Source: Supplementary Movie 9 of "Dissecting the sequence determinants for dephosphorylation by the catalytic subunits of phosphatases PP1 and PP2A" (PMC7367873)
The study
The authors ask which phosphorylated sequences the phosphatases PP1 and PP2A act on, using peptide libraries, proteomics and cell experiments. One candidate PP1 substrate is the docking protein GAB2, which they film in live cells from three human cancer lines after adding EGF or a peptide.

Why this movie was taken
It shows SW-480 cells (human, colon cancer) transiently transfected with GAB2 tagged with the red fluorescent protein mKate2, shown in greyscale; brightness reports where tagged GAB2 is. Cells were serum-starved for 45 min to 1 h, then given PDPm-Nal (50 µM final) after frame 3 (45 s). PDPm-Nal is the control version of PDP-Nal, a peptide that frees active PP1 from its partner proteins; in PDPm-Nal two residues of the PP1-binding motif are changed to alanine. Single-panel confocal time-lapse, one frame every 15 s, clock printed from 0 to 720 s. Scale bar 25 µm.

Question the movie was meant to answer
Does the distribution of GAB2 within the cells change after the control peptide is added, and if so, where and when?

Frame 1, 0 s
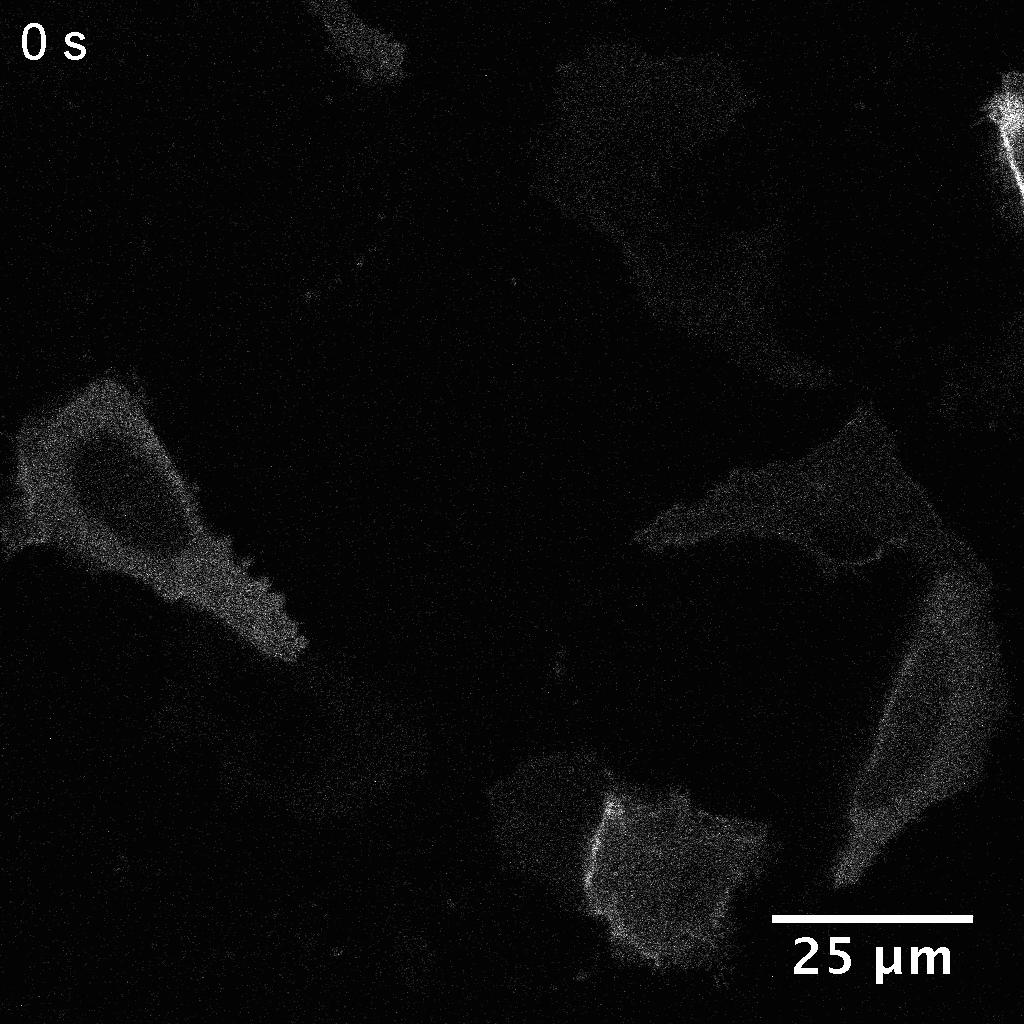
GAB2 is a docking protein without enzymatic activity, and in these SW-480 cells it sits mainly in the cytosol before any treatment. In other work, growth-factor receptors recruit GAB2 through GRB2, and its PH domain can bind PIP3 in the plasma membrane; once tyrosine-phosphorylated, it gathers SHP2 and the PI3K subunit p85 [PMC3640961]. Phosphorylation at two serine/threonine sites recruits 14-3-3 and breaks the GRB2 link [PMC4812247], so a phosphatase such as PP1 could in principle release GAB2 to the membrane. PDP-Nal frees PP1 by occupying the groove that holds its regulatory partners. PDPm-Nal should bind that groove poorly, so it tests whether adding peptide alone moves GAB2.

After starvation, receptor drive should be low, and the elongated cell fits this: GAB2-mKate2 fills its cytoplasm, is about three times weaker over the oval nucleus, and forms no strong continuous rim. The baseline is not uniform, though. GAB2 already lines the border where two cells meet, and in the brighter of the pair the line continues past the contact onto an edge with no visible neighbour. Bright lines also mark a strongly expressing cell and, faintly, a triangular cell's concave edge. Doubled membrane at a contact therefore cannot easily explain all of this; residual local signalling, folded membrane or an untransfected, invisible neighbour could. Expression also varies widely, as expected after transient transfection, so each cell must be compared with itself.

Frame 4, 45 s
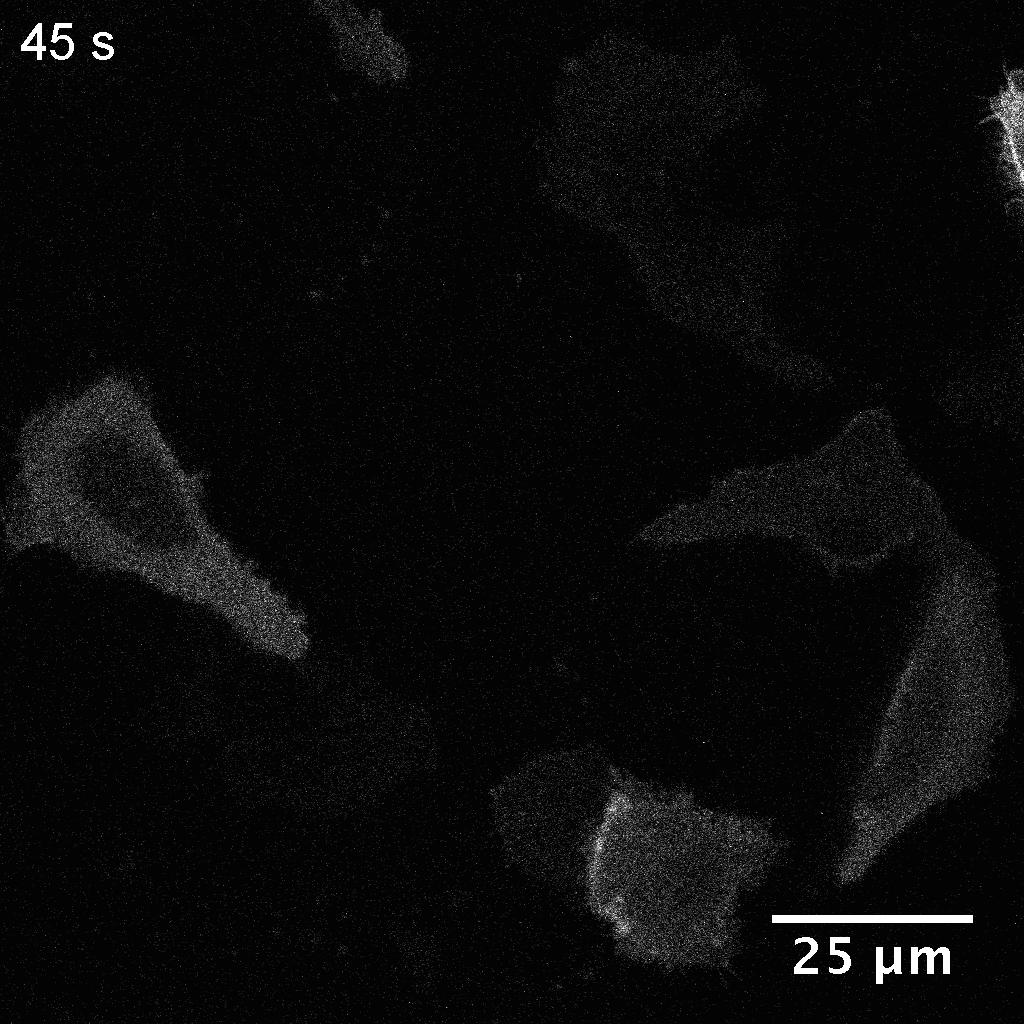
GAB2 keeps its resting distribution through the starved baseline. It still fills the cytoplasm of the elongated cell, stays lower in the nucleus, and lines the contact between the paired cells at every time point. That persistence argues against a brief signalling burst at the contact; stable membrane-bound GAB2 or membrane overlap both remain possible.

The pattern barely shifts until 30 s. By 45 s the contact line is broader, the elongated cell's nucleus is less sharply outlined, and fine protrusions are clearer on the strongly expressing cell. Because cell outlines alter together within a single 15 s step, a slight focus shift, perhaps from adding the peptide, is likelier than GAB2 entering nuclei or leaving membranes.

The clock places peptide addition at about this moment, so this frame probably shows little or no exposure. PDPm-Nal would still have to enter the cells before it could reach PP1, and no cell has gained a new GAB2 rim.

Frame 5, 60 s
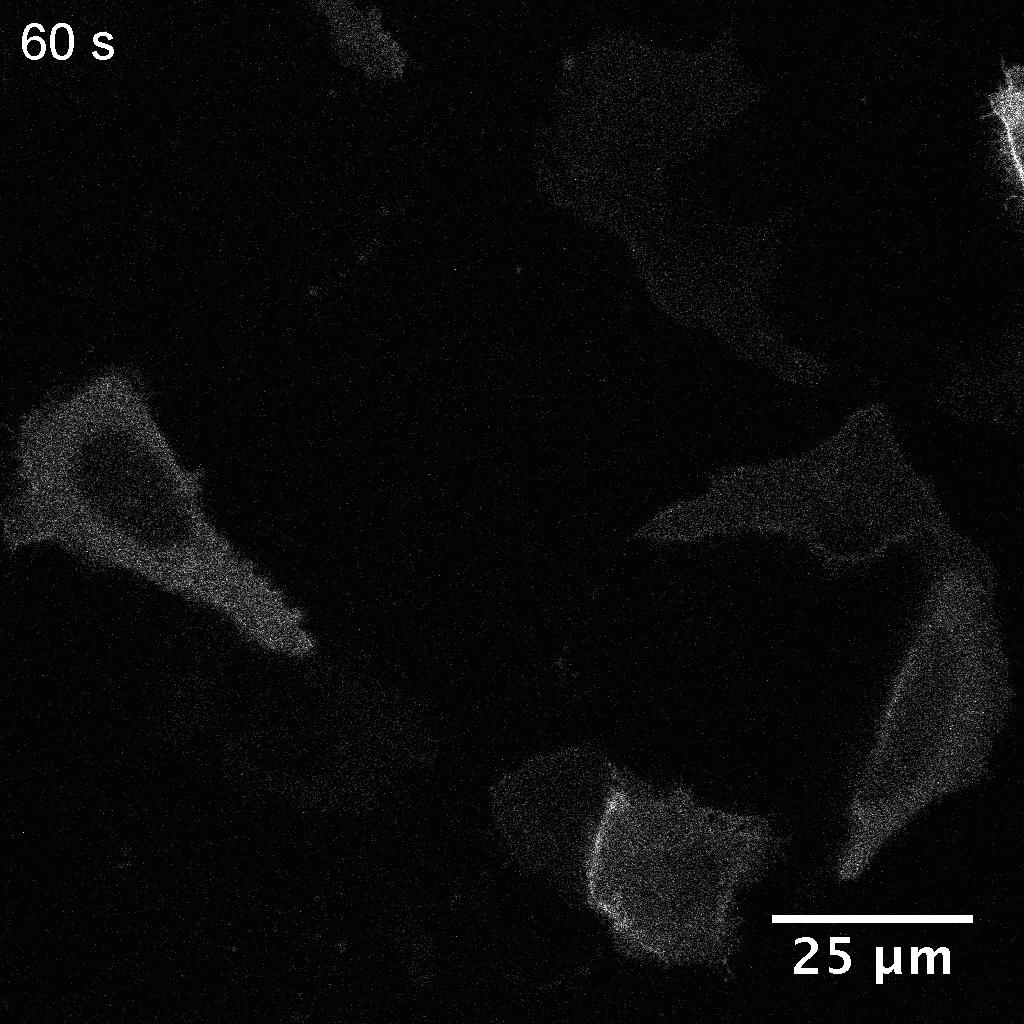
GAB2 has not been recruited to the membrane in roughly the first 15 s after the control peptide. It still fills the cytoplasm, and no cell has gained a continuous rim. The contact line between the paired cells is narrow again, and the elongated cell's nucleus is more clearly outlined than at 45 s. The reversal is only partial: the strongly expressing cell's edge line stays about a fifth weaker than before 45 s, and a short thin process stands out on that cell. A focus disturbance that has not fully settled is likelier than loss of GAB2 from the membrane, though a real change in that cell cannot be excluded.

The spindle-shaped cell carries a faint GAB2 line along one free edge, already present before exposure. It runs where only a thin strip of cytoplasm separates the nucleus from the edge and is barely brighter than that cell's cytoplasm elsewhere, so much of it may be cytosolic GAB2 squeezed beside the nucleus rather than a membrane-bound pool.

An early lack of response is expected if PDPm-Nal cannot displace PP1's partners, but it is weak evidence so soon: the peptide has probably barely entered the cells, and even the active version might not have acted yet.

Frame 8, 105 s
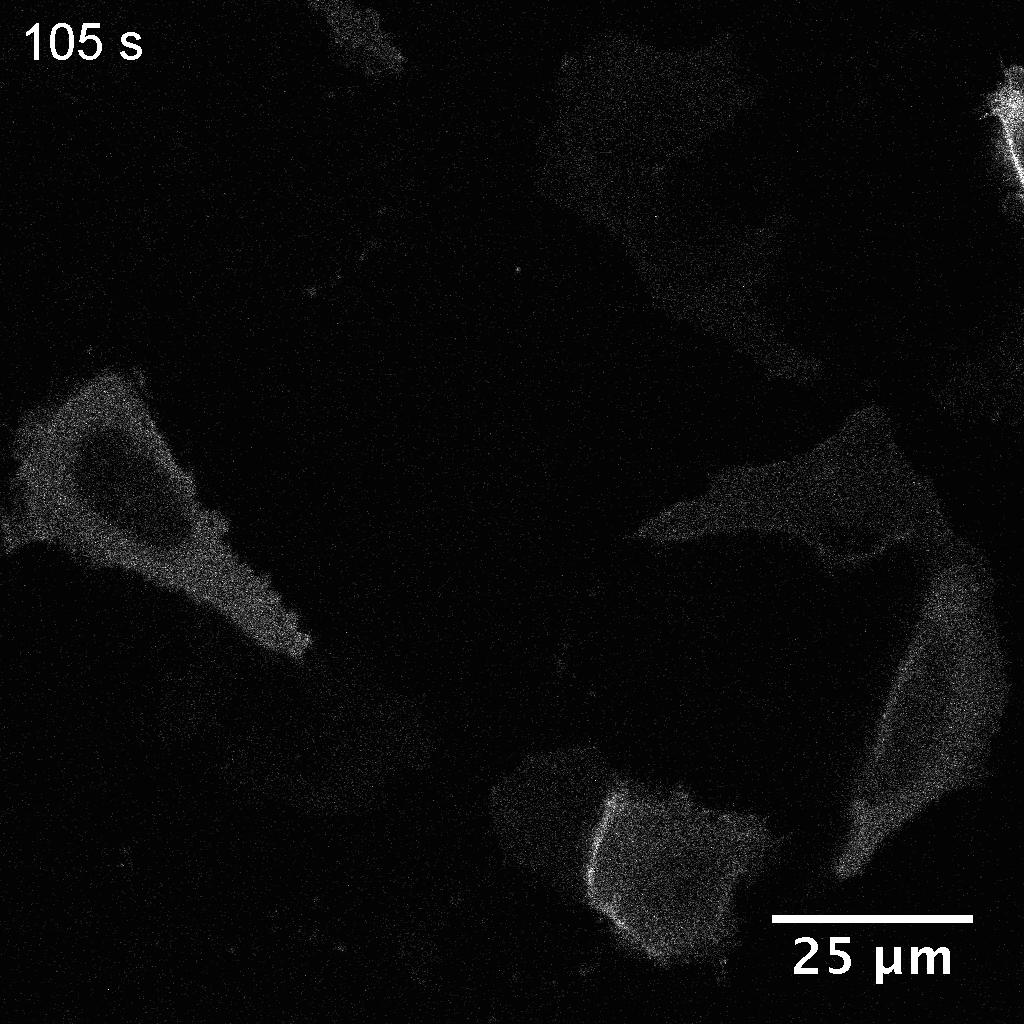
GAB2 remains in its resting distribution about a minute after the control peptide was added. It still fills the elongated cell's cytoplasm and stays low in its nucleus. The contact line between the paired cells and the spindle-shaped cell's faint edge line also persist, with no sustained brightening or spread around either cell.

What does move is the elongated cell's surface. Beside the nucleus, where the body narrows into the tail, a small bulge appears by 90 s and is fuller at 105 s. GAB2 inside it is about as bright as in the nearby cytoplasm, so the protein has probably just flowed in with the cytosol rather than been recruited to the membrane. The bulge could be an actin-driven ruffle or a small bleb; this edge already carried a bump before, so ordinary surface activity is likelier than a peptide effect.

The lack of recruitment fits a peptide that cannot free PP1, but slow peptide entry could still explain it.

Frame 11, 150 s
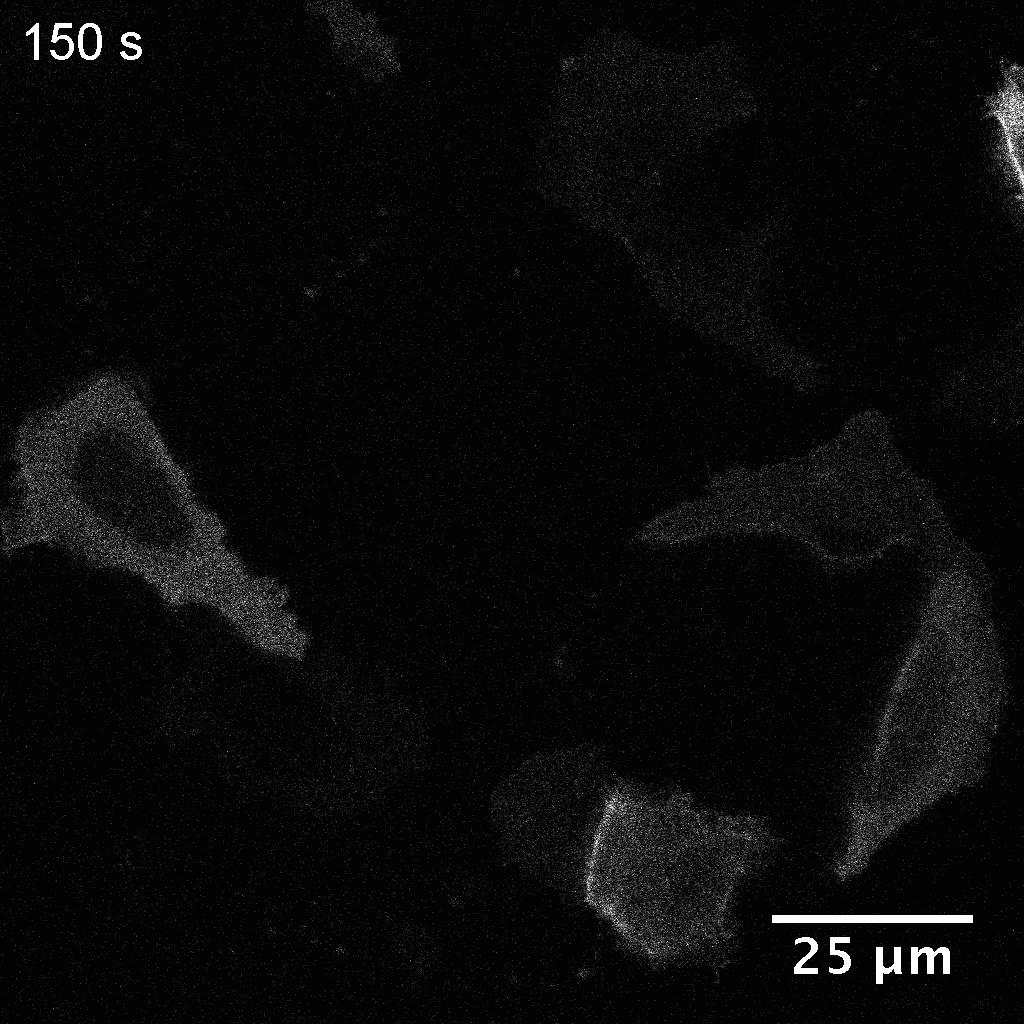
GAB2 still shows no recruitment to the membrane about 105 s after the control peptide, while the elongated cell keeps reshaping its surface. By 120 s a small projection has formed where the tail begins, on the side opposite the earlier bulge, and it persists through 150 s. Another bump grows near the tail tip from 135 s, as the first bulge becomes less distinct.

These changes are local and out of step with one another, which fits small actin-driven ruffles or protrusions better than a shift of focus. GAB2 in them is about as bright as in the adjoining cytoplasm and forms no rim, so it is probably carried along with the cytosol. Without untreated cells filmed for as long, I cannot rule out that the peptide influences this activity.

The contact line between the paired cells and the spindle-shaped cell's edge line persist without spreading. The longer exposure adds to the evidence for an inactive control, but peptide entry remains unmeasured.

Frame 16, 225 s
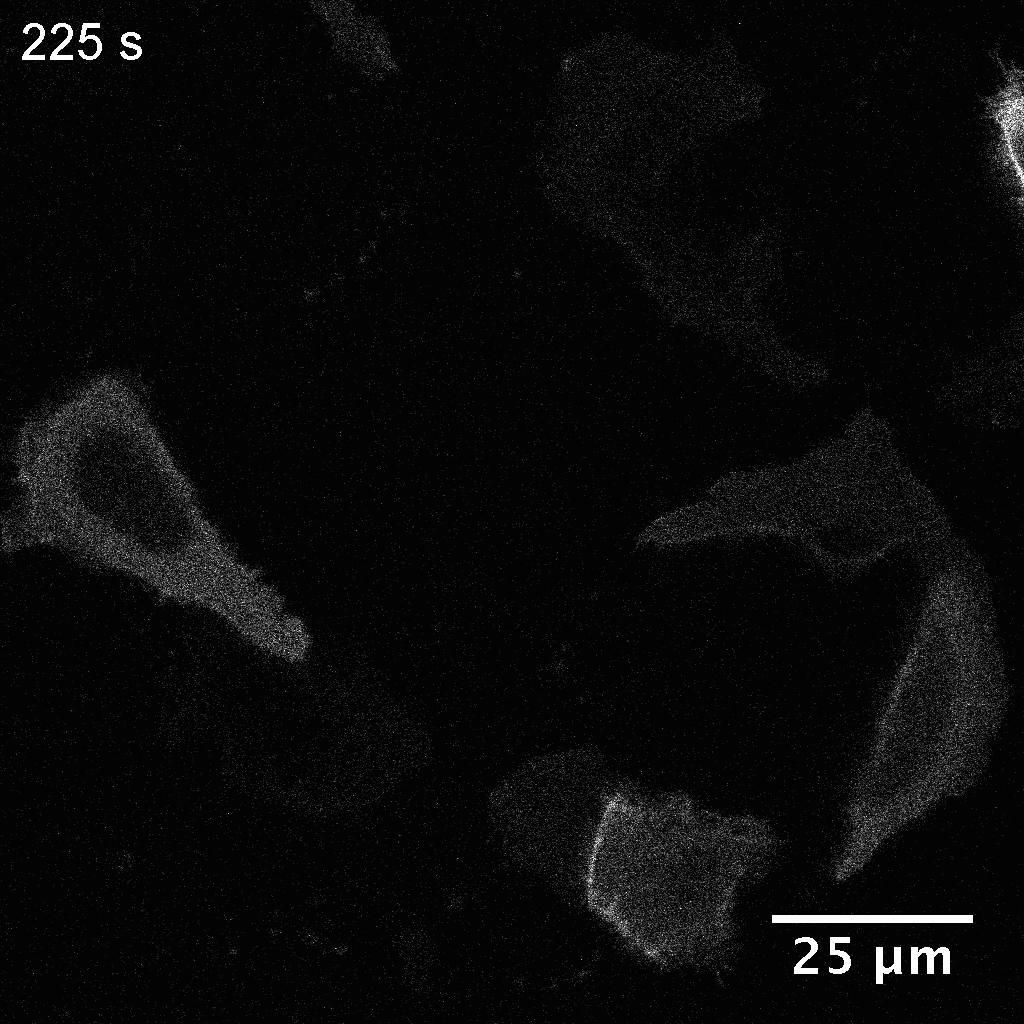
GAB2 stays in its resting distribution three minutes after the control peptide, while the elongated cell takes back much of its earlier surface relief. The projection at the base of its tail flattens by about 180 s, and the bulge beside the nucleus also subsides. The tail's other side stays scalloped, with small bumps changing from step to step, until it is smoother and the tip rounder at 225 s. Bumps that form and subside within a minute or two fit ongoing actin-driven ruffling or small blebs rather than a sustained shape response. GAB2 in them still matches the nearby cytoplasm, which favours passive filling.

The strongly expressing cell is active too: its short thin process begins to lengthen after about 180 s and carries GAB2 with it, probably as a filopodium or retraction fibre.

The nucleus stays low in GAB2, the line between the paired cells neither spreads nor clearly brightens, and the spindle-shaped cell's edge line keeps the same strength relative to its cytoplasm. GAB2 is therefore neither recruited to nor released from these edges. The result increasingly fits a peptide that leaves PP1 with its partners.

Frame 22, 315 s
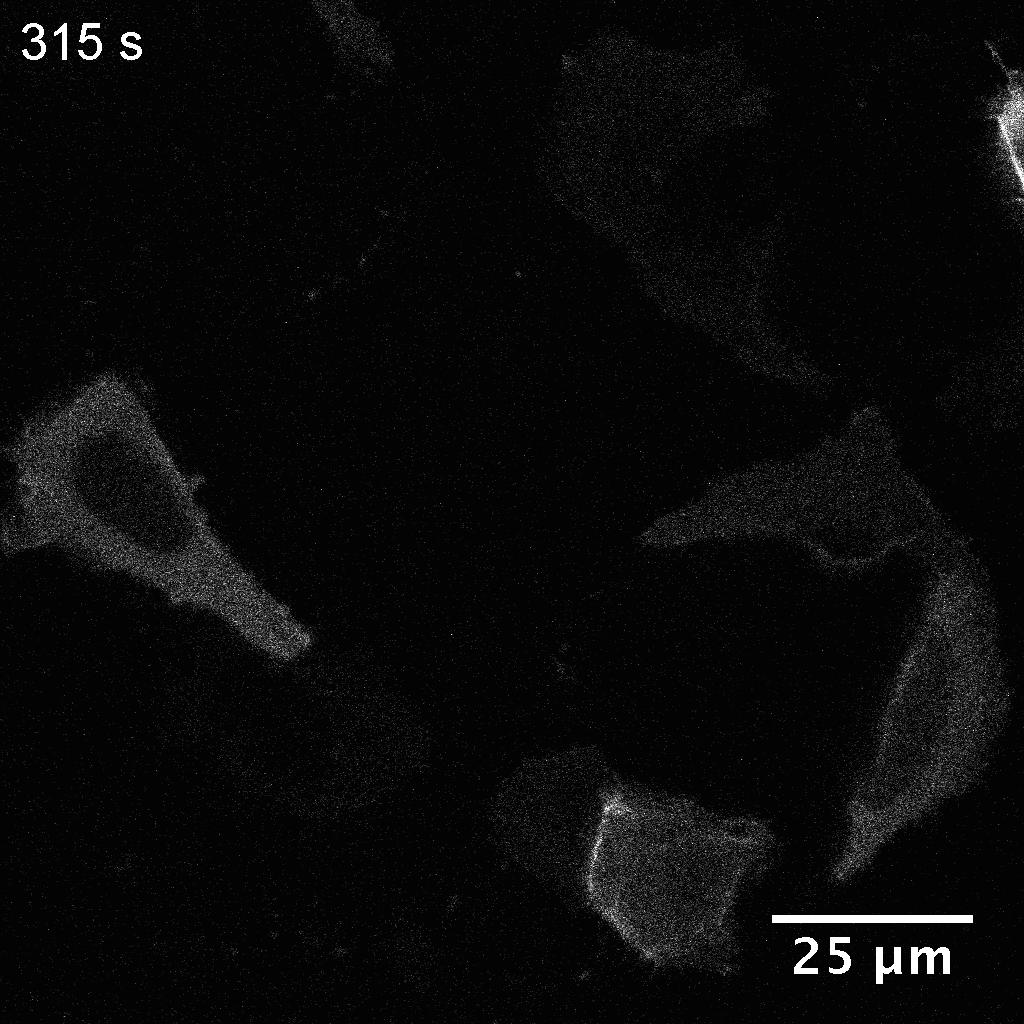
GAB2 still shows no shift to the membrane about four and a half minutes after the control peptide. The elongated cell keeps its GAB2 in the cytoplasm and out of the nucleus, and the line between the paired cells persists without spreading. The spindle-shaped cell's edge line is unchanged, so that cell gives no sign of recruitment either.

The elongated cell goes on remodelling its surface. Its tail tip changes from rounded to blunter and more angular by about 270 s, small bumps reappear at the tail base by 300 s, and a narrow projection stands out beside the nucleus at 315 s. The tail neither retracts nor lengthens clearly, which fits local actin turnover rather than migration or collapse. The strongly expressing cell's thin process has meanwhile grown to roughly 6 µm, about twice its length at 60 s.

In the brighter paired cell, GAB2 outlines a small dark pocket near the far corner, recognisable from about 270–285 s and clear at 315 s. This is probably a membrane fold or ruffle, possibly a forming vacuole, and too local to count as recruitment. The longer exposure strengthens the case for an inactive control, although peptide entry remains unmeasured.

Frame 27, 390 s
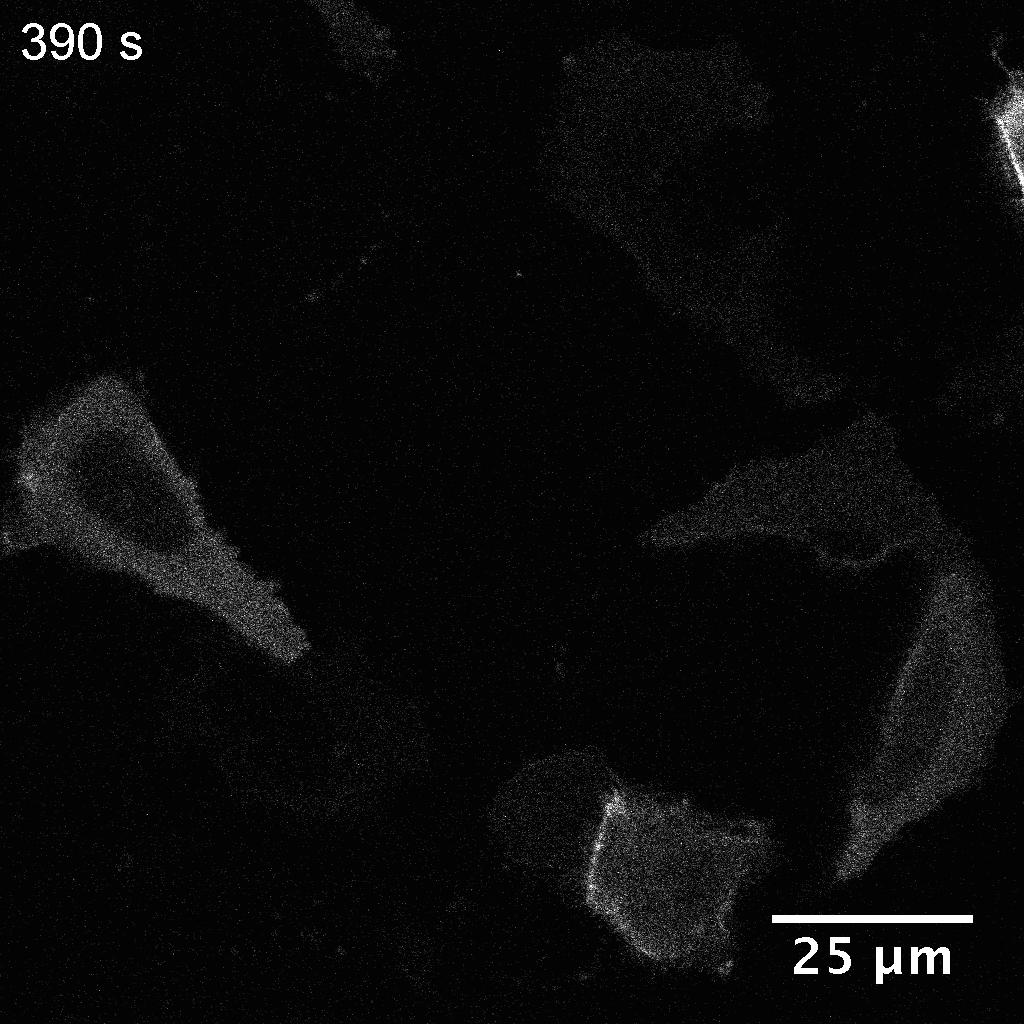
GAB2 has still not formed a new rim in any cell nearly six minutes after the control peptide. It remains in the elongated cell's cytoplasm and low in its nucleus. The line between the paired cells is slightly patchier and has become a little brighter, by about a tenth since 315 s, but neither longer nor broader. The spindle-shaped cell gains no new rim.

The elongated cell's surface activity shifts along the same side. The projection beside the nucleus shortens and broadens after 330 s as small bumps appear along the tail, and both are lower by 390 s. GAB2 in them matches the adjoining cytoplasm, so cytosol probably fills short-lived ruffles or blebs.

A GAB2-bright spot builds up at the end opposite the tail from about 345 s, is clear by 375 s and remains at 390 s, clearly brighter than the cytoplasm around it. It could be a membrane fold or a local GAB2 cluster, but it does not spread along the edge. The paired cell's dark pocket is still present, with GAB2 around it. Having lasted more than a minute, it is more than a momentary ruffle; a stable fold or an enclosed pocket are both possible.

